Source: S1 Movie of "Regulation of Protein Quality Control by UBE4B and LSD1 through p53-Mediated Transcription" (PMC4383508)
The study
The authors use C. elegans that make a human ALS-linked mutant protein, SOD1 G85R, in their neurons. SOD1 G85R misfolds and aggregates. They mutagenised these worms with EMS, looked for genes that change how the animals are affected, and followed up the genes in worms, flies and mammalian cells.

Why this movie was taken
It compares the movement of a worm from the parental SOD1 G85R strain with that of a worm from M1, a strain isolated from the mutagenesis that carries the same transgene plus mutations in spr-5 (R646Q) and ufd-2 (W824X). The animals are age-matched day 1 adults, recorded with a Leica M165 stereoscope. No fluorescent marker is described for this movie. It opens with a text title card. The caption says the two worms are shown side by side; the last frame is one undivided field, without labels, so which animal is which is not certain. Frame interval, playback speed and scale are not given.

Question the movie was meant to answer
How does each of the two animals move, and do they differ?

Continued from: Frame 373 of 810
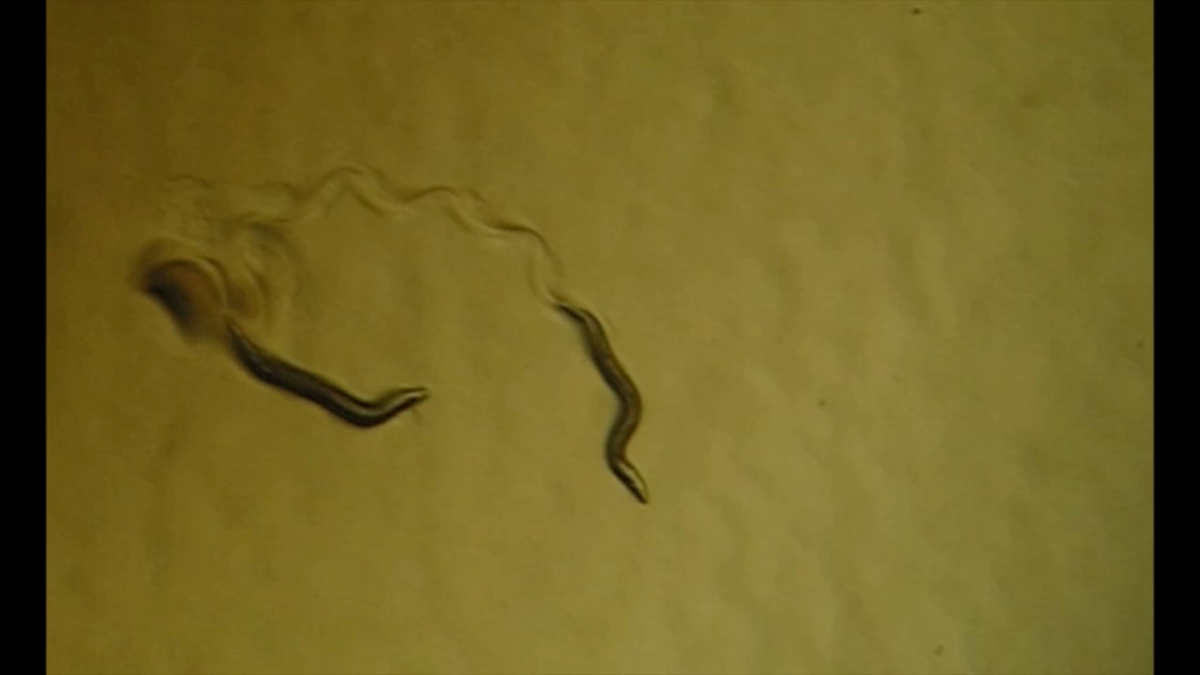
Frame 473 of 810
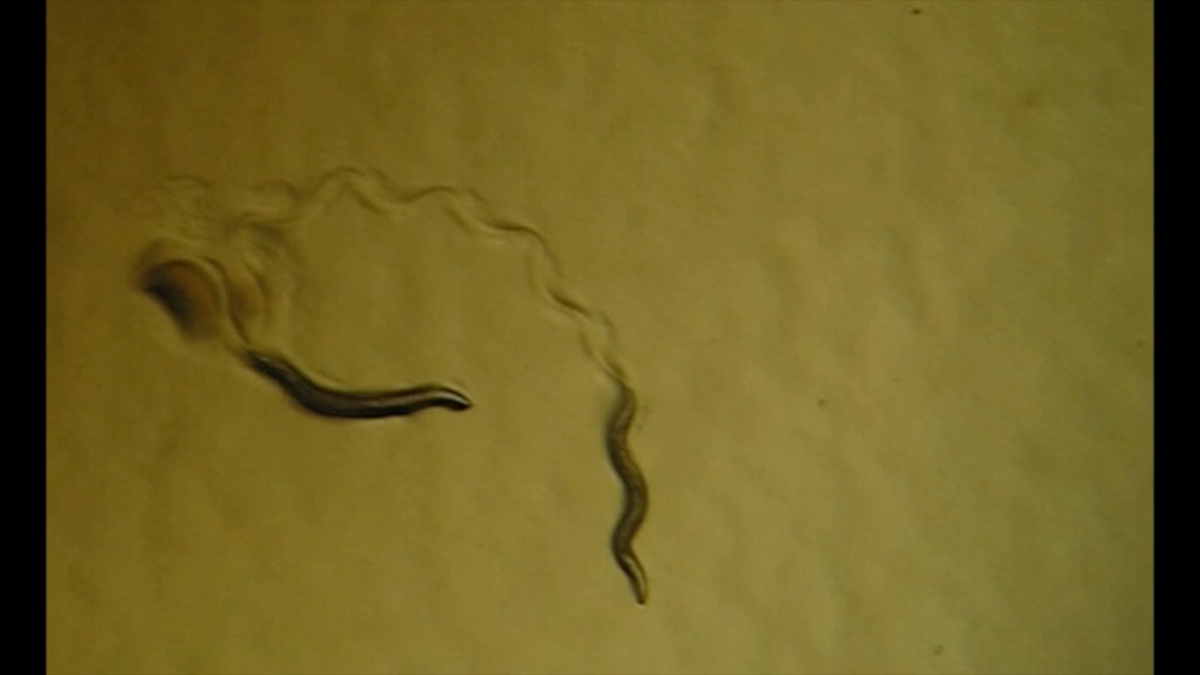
The parental worm shows that SOD1 G85R has not abolished its wave: the deep bend behind its head shifts back past mid-body, becoming broader and shallower, and the animal slides forward by about a fifth of a body length. Its tail draws away from the disturbed patch, leaving a short groove, so the free tip is very probably the head. Relay along the body therefore works, but it is probably slow and weakening. The bend also slips rearward over the agar as the body moves forward, so part of its push is lost. The head still flicks to one side and then the other, but these new bends stay near the tip. As the worm remains slow after its tail moves away, drag from the patch now explains less.

The M1 worm makes about one full head swing in this interval and passes the bends back along a body that keeps its alternating curves, each fixed on the agar. It gains a little under half a body length, roughly twice the parental gain. Weak motor drive or feedback under SOD1 G85R, partly relieved in M1, would fit, but movement cannot locate the fault.

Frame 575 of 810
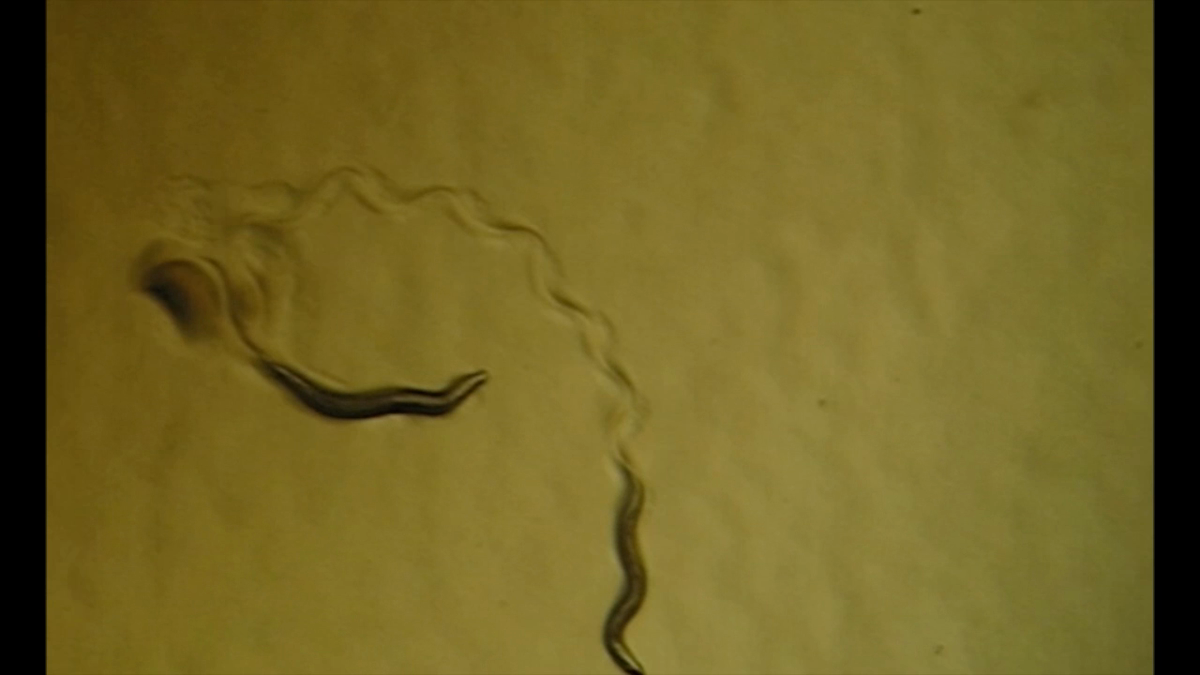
The parental worm's crawling has slowed again, although its head can still bend strongly. Its head straightens from one side, hovers with only a slight dip, then curls to the other side and reaches outward, leaving a new bend just behind it. The broad mid-body bend stays nearly fixed on the agar as the tail slides forward slightly, so the animal gains less than a tenth of a body length. With its tail already clear of the disturbed patch, snagging there is a weaker explanation. The new bend has not yet had time to show whether it will travel backward.

M1 completes about one full head swing, while the parental worm manages little more than one sideways reversal. M1's bends pass along the body, and it advances about a third of a body length until its head reaches the field edge. SOD1 G85R therefore probably slows bend initiation as well as weakening relay, with both partly relieved in M1; a brief behavioural slowdown in the parental worm remains possible.

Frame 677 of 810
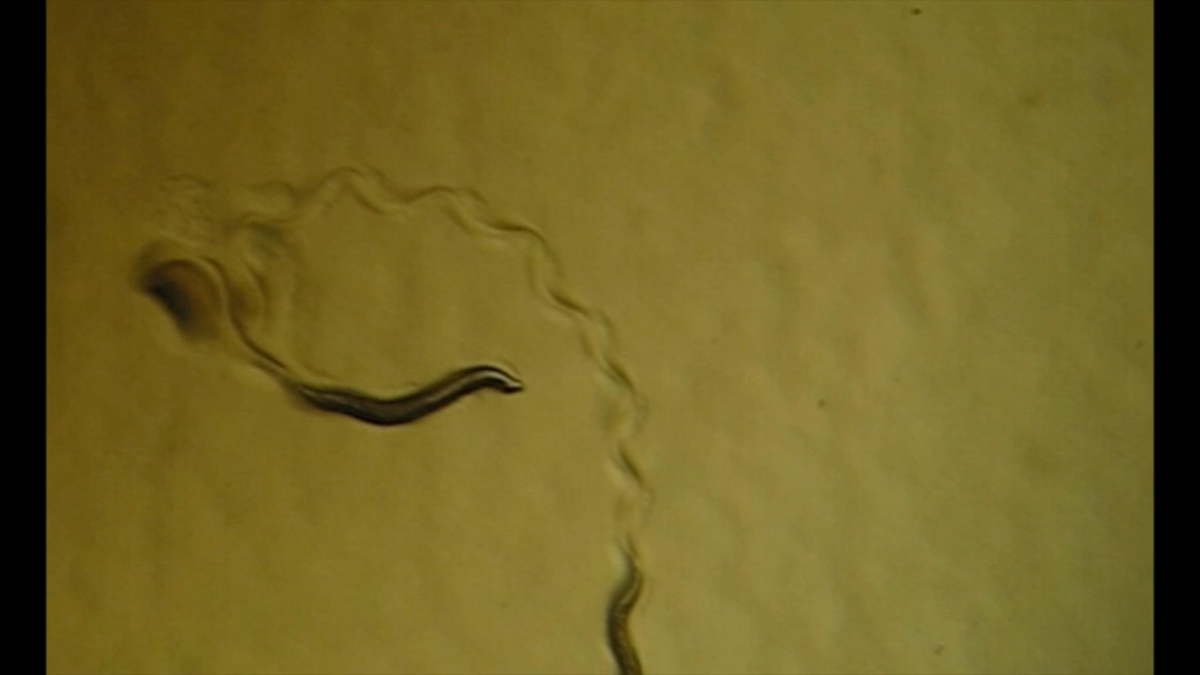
The parental worm now relays the bend that was left unresolved. The curve behind its head moves back to mid-body, and the older bend ahead of it on the same side passes toward the tail. The slight opposite bend between the two flattens for a while, so mid-body looks nearly straight, and then shows again closer to the tail: the two bends stay separate, although only weakly. The body slides forward by roughly a sixth of its length and its tail follows the groove, so SOD1 G85R leaves some working propagation. The newer bend also shifts rearward over the agar by about a fifth of a body length instead of staying fixed as in M1. Its wave is therefore slipping, as expected if a shallow, weakly contracted bend grips the agar poorly.

Its head straightens, dips to the other side, partly levels and then dips more deeply, forming a fresh opposite bend. Head drive thus persists, but small flicks do not each become a body wave.

M1's visible rear keeps alternating curves and its tail advances about two-fifths of a body length, roughly two and a half times the parental gain. Its head has left the field, so its head swings can no longer be counted. The parental slowdown noted earlier was partly temporary.

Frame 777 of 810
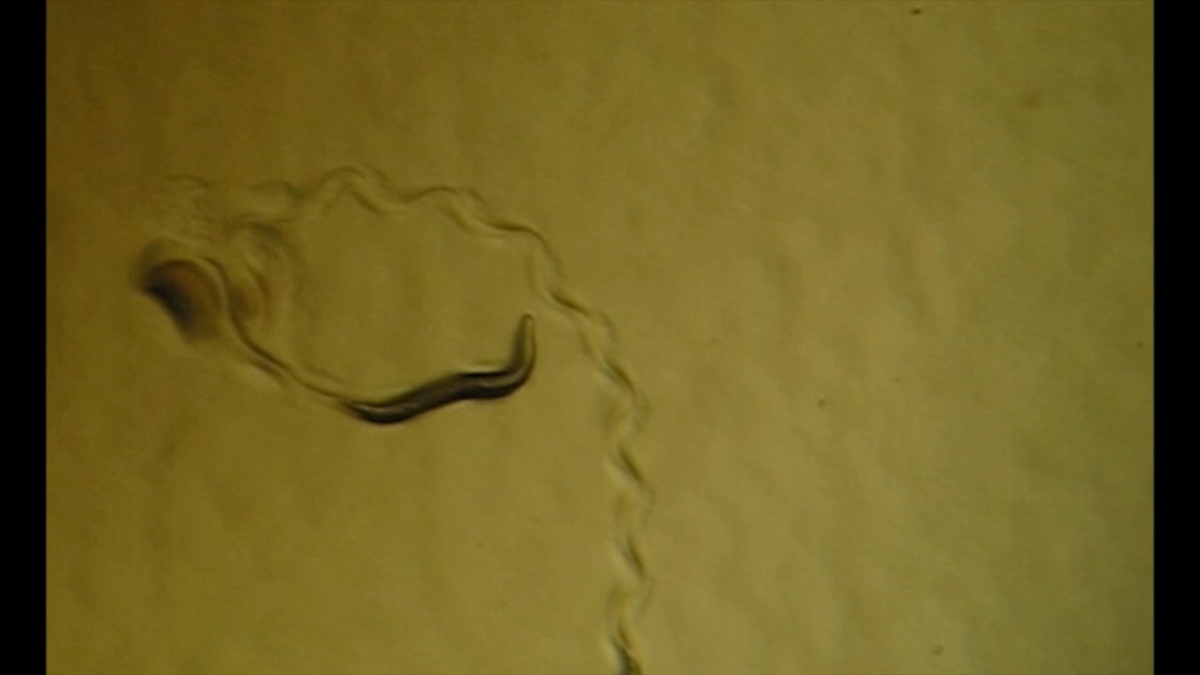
The parental worm completes its clearest stretch of crawling so far, passing the older bend back along its body as the head makes the next. That bend stays almost fixed on the agar while the body slides through it, so it shifts from mid-body to near the tail, and the tail advances roughly a quarter of a body length. The bend before it slipped rearward over the agar, so the wave now grips better and more of it becomes forward travel.

The head straightens slowly from its dip, crosses over, then curls strongly to the opposite side. The tail speeds up as this bend deepens, consistent with renewed forward drive. The opposite bend behind the head flattens to a slight crest, however, so transmission remains uneven under SOD1 G85R.

M1's tail advances nearly two-fifths of a body length and nearly leaves the field. The gap narrows to about 1.5-fold, so parental crawling is intermittent and slow, not absent. One worm per strain cannot show how variable that difference is.

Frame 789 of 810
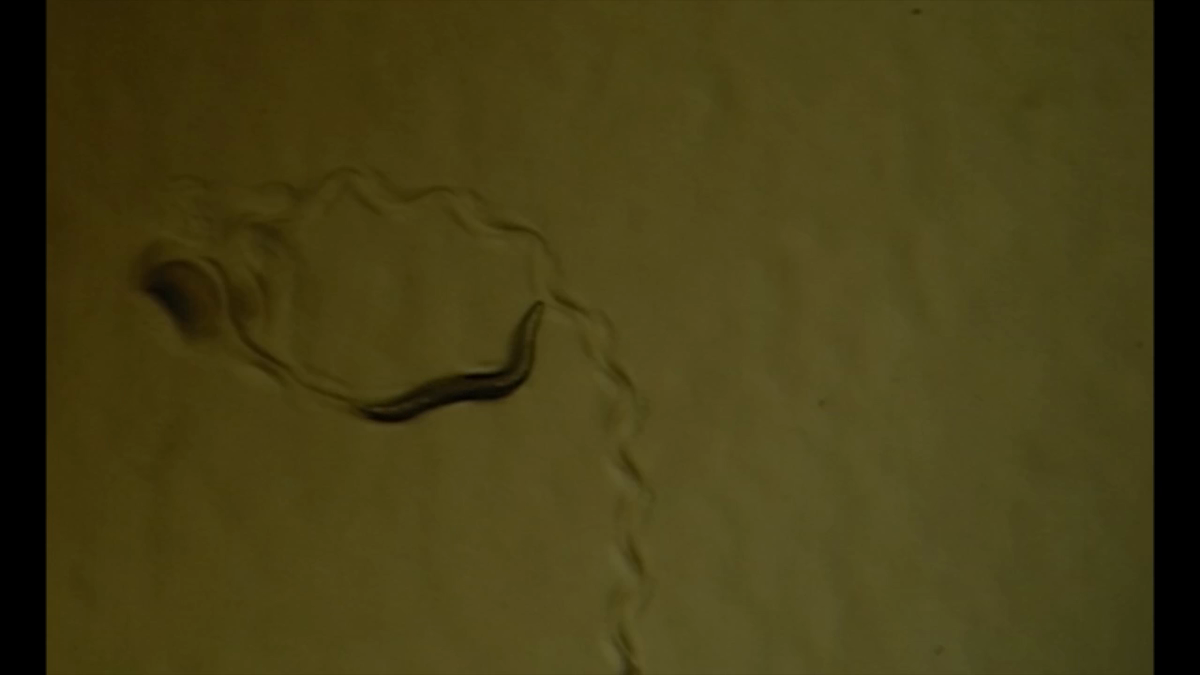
The parental worm is in a brief forward burst, so its SOD1 G85R-burdened circuit can still generate effective thrust. Its head uncurls and reaches outward to the edge of M1's groove, as expected if muscle on the inside of the curl relaxes or the opposite side contracts. The bend just behind the head stays almost fixed on the agar while the body slides through it, and the tail follows by roughly a twentieth of a body length. That is nearly twice the parental worm's average pace over the preceding, much longer interval, extending the speed-up noted there, and it about matches the pace M1 has kept throughout. The defect may therefore lie more in sustaining drive than in capping peak speed, although a short burst cannot separate neuronal toxicity from normal switching of behaviour.

M1's tail slips almost completely out of the field, leaving its regular groove. With so little of the tail visible as the movie fades out, a fair comparison of speeds is no longer possible; the strain contrast rests on the longer intervals.

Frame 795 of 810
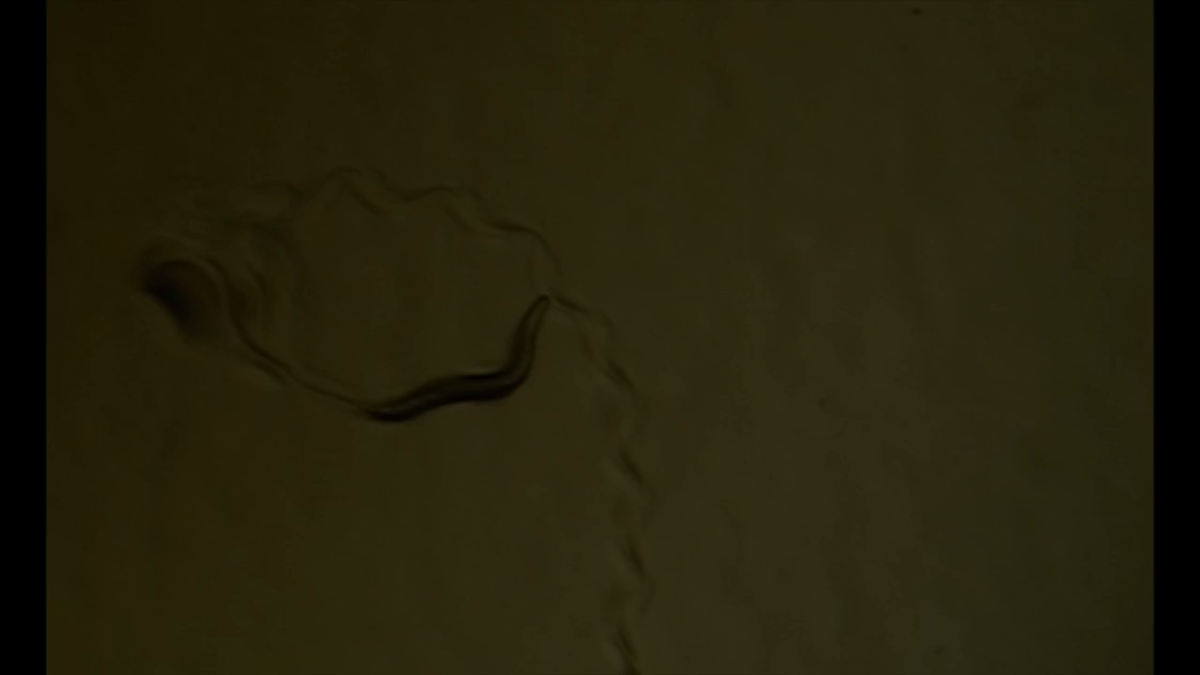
The parental worm is still crawling slowly forward, so the burst continues at roughly the same pace but without a new body wave. Its head tip and tail both advance by about 3% of body length while the bend behind the head stays nearly fixed on the agar, meaning the body still slides along its own curve rather than just stretching its head. The tip now reaches M1's groove, which could steer its next movement mechanically. The interval is too short to show whether this drive is sustained.

With M1 essentially gone, the two grooves give a longer record of each wave. M1's is regularly scalloped, as expected from repeated, evenly timed bends, whereas the parental groove is a smoother line with few, shallow undulations. This supports irregular bend initiation and uneven relay under SOD1 G85R, partly relieved in M1, though grooves record neither speed nor the neurons at fault.

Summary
C. elegans crawls by starting dorsoventral bends at the head and relaying them tailward through motor neurons, muscle and stretch feedback. Each bend grips the agar while the body slides through it. Both worms carry SOD1 G85R. Frames 3–159 show only the title card.

From frames 173–181, M1 (spr-5; ufd-2) holds alternating bends and begins a head swing. By frame 275 it is passing bends along its body, and it crawls at a steady pace until its head reaches the field edge near frame 575 and its tail is essentially gone by frame 795.

The parental worm starts nearly straight, with one end in a disturbed patch. A first head bend fades in the front third of the body by frame 275. Its head curls strongly by frame 371, but the body barely advances. Between frames 373 and 473 that bend travels past mid-body, slipping on the agar. The worm slows again by frame 575, relays another slipping bend by frame 677, then grips better and travels faster through frame 795. Its motor system therefore works, but slowly and intermittently.

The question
The animals do differ. From frames 177 to 575, M1 covers roughly 1.6 body lengths with regular, propagated bends, about one full head swing per 100 frames. The parental worm gains about 0.4 body length; its large head bends come about half as often, its small flicks do not become body waves, and the bends it does relay travel tailward about half as fast as M1's. The gap varies: M1 is about two and a half times as fast over frames 575–677 and about 1.5-fold faster over 677–777, and the last parental burst about matches M1's earlier pace.

The movie answers clearly how these two animals moved, but only partly whether the strains differ. It shows one worm of each, early drag may have slowed the parental worm, and there is no non-transgenic control. It supports suppression, without showing whether rescue is complete, which mutation matters or what happens to SOD1.

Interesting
1. Parental head movements are unequal in effect: strong curls are relayed down the body (frames 371–473 and 575–677), whereas weaker bends fade near the head (frames 205–275 and 430–473). Relay through body motor neurons may need a stronger starting bend than normal. Moderately confident about the pattern, not the cause. Test by tracking curvature along many worms, with calcium imaging of B-type motor neurons.

2. Parental crawling comes in spells, and the late burst reaches about M1's pace (frames 777–795). SOD1 G85R may impair sustained drive more than peak output, but normal behavioural switching or release from the patch could explain it. Low confidence. Test with long recordings on uniform agar, including non-transgenic worms, and optogenetic activation of AVB.

3. Two parental bends slide rearward over the agar as they are relayed (frames 373–473 and 575–677), whereas M1's bends and the last parental one stay fixed. Shallow, weakly contracted bends may grip poorly, which would fit the reduced acetylcholine release inferred in earlier SOD1 G85R worms from aldicarb resistance with normal levamisole sensitivity (PMC2621352). A wetter surface near the patch is another explanation. Low confidence from two events. Test by measuring slip and bend depth across animals on uniform agar, imaging dorsal and ventral muscle calcium, and comparing aldicarb sensitivity in parental, M1 and single-mutant worms.

